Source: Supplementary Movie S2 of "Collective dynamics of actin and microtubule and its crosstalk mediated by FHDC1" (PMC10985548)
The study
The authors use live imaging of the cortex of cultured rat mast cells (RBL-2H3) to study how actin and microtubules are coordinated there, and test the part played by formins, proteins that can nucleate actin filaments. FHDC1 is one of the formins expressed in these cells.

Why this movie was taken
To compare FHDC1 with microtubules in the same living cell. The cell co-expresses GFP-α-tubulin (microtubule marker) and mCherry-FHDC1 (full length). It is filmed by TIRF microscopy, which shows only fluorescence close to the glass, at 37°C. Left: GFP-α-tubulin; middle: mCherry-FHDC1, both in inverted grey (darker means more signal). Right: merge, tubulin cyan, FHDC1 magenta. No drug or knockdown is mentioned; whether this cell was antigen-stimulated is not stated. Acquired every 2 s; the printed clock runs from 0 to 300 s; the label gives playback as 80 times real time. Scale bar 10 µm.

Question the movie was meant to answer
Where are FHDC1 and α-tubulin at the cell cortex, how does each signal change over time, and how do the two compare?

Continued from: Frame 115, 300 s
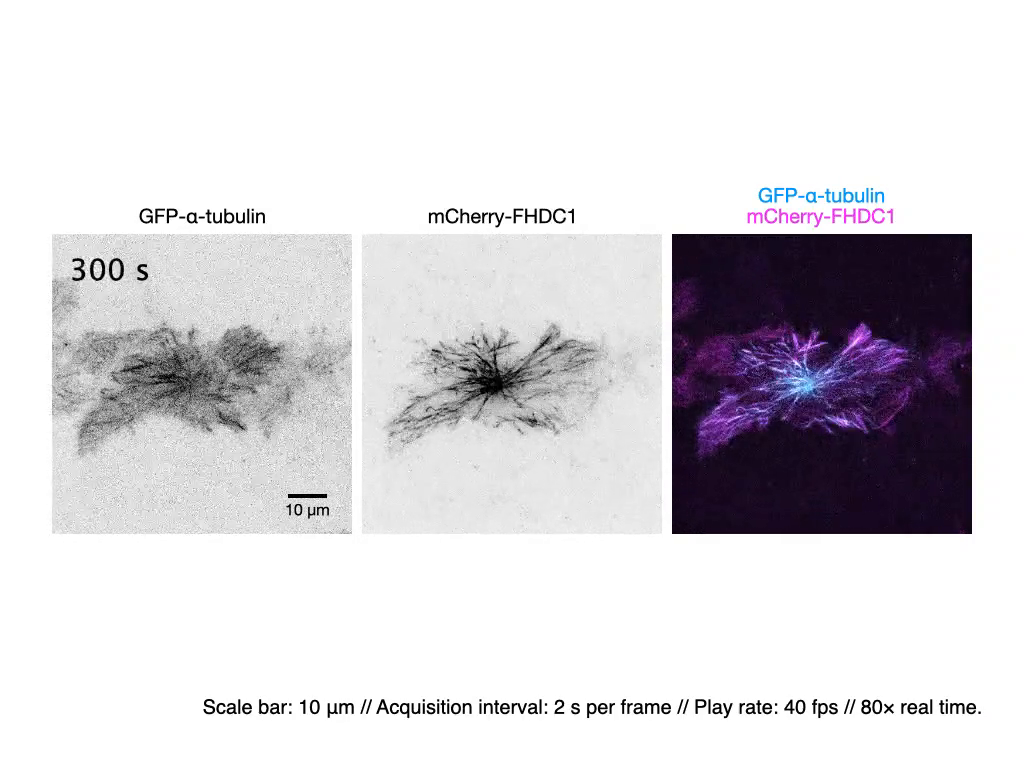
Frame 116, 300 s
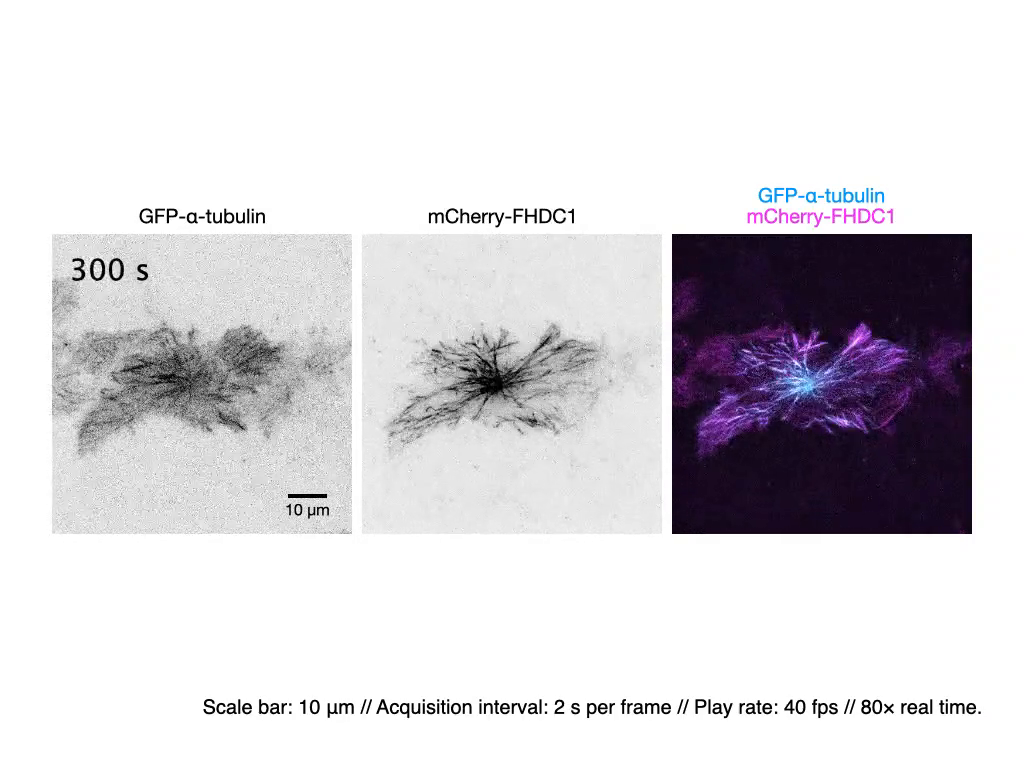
The mast cell's microtubule array shows no visible change: strands, hub and diffuse lobe signal match the previous frame in every panel, and the clock still reads 300 s. This is the same time point held at the end of the recording, so the stillness says nothing about microtubule stability or FHDC1 turnover.

The panel labelled FHDC1 and the merge still repeat the 0 s pattern, so the rearrangement between 298 and 300 s is not an event in the cell. What the movie as a whole supports is unchanged: both markers share the main microtubule strands while sectors of the array gain and lose cortical contact, some of them in sequence around the hub. The driver of those shifts is not labelled here, and the diffuse cortical pool is probably unpolymerised tubulin if the panel labels, rather than the merge, are right.

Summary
This mast cell holds a radial microtubule array against its ventral cortex, and FHDC1 shares the array's main strands. At 0 s, strands fan from a hub, probably the centrosome region, into two lobes. Over five minutes the cell's area varies by only about 3%, while the array changes sector by sector, each sector's signal in the FHDC1-labelled panel ranging over about 30-50% of its mean. The hub-side part of the upper-lobe bundle fades between 50 and 56 s, returns by 92 s, and is lost again by 112-116 s. Some losses travel: at about 154-172 s a zone of weak contact sweeps from the upper side to the lower lobe at roughly 0.8 µm/s, and a slower sweep follows at about 200-234 s. Flank microtubules buckle from about 144 s and stay bent beyond 180 s. A tangle beside the hub at 226 s opens by 242 s, and by 296 s the spokes above the hub are short stubs. Strands often return along old paths, so reversible contact, bundling and buckling probably contribute, alongside growth and shrinkage. Opposite and travelling changes make focus drift or tilt an unlikely main cause. At 300 s the middle and merged panels repeat 0 s, so that last jump is not biology and 298 s is the last usable comparison.

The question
The movie answers most of this. Both markers lie along the same main strands from hub to lobes, and rise and fall together in every sector within about one 2 s frame in most sectors. This supports FHDC1 along the microtubule lattice rather than only at tips, in an overexpressing cell. Their distributions differ: one is strongest at the hub, the other relatively peripheral with a diffuse pool. The panel labels make the hub-rich marker FHDC1, while the merge makes it tubulin. Another cell of the study with the same markers also shows FHDC1 relatively enriched centrally, and labelled tubulin without FHDC1 shows a diffuse pool, so the panel labels are probably right and the merge colours exchanged. Bleed-through was not excluded, molecular exchange is unresolved, and the 300 s mismatch between panels should not be read as separation.

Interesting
1. Loss of microtubule contact sweeps around the hub in both markers (154-172 s, 200-234 s). Resting and stimulated RBL-2H3 cells carry travelling cortical waves (PMC11378572), and in two companion cells microtubule signal falls about 5-8 s after N-WASP arrives. A cortical actin wave displacing microtubules is therefore a good guess, but nothing here labels it. An actin or N-WASP marker in this same assay, with and without FHDC1 knockdown, would test it.

2. Outer bundle segments repeatedly persist while hub-side parts fade (66, 148, 258 s). Distal microtubules may be anchored to the cortex while inner parts lift or splay. I am moderately confident, because shrinkage of individual microtubules is hidden, and growth at 0.3 to 0.6 µm/s could refill several micrometres in 10-15 s. EB3 imaging with 3D or multi-angle TIRF, and depletion of cortical anchors such as CLASP or LL5β, would test this.

3. The ratio of FHDC1 to tubulin falls about threefold from hub to periphery, if the panel labels are right. FHDC1 might prefer older or bundled microtubules near the hub, or free tubulin might simply dilute the ratio at the edge. The gradient is clear, though the hub is partly saturated; its meaning is uncertain. Single-label cells, and FHDC1 lacking its microtubule-binding region, would separate these.

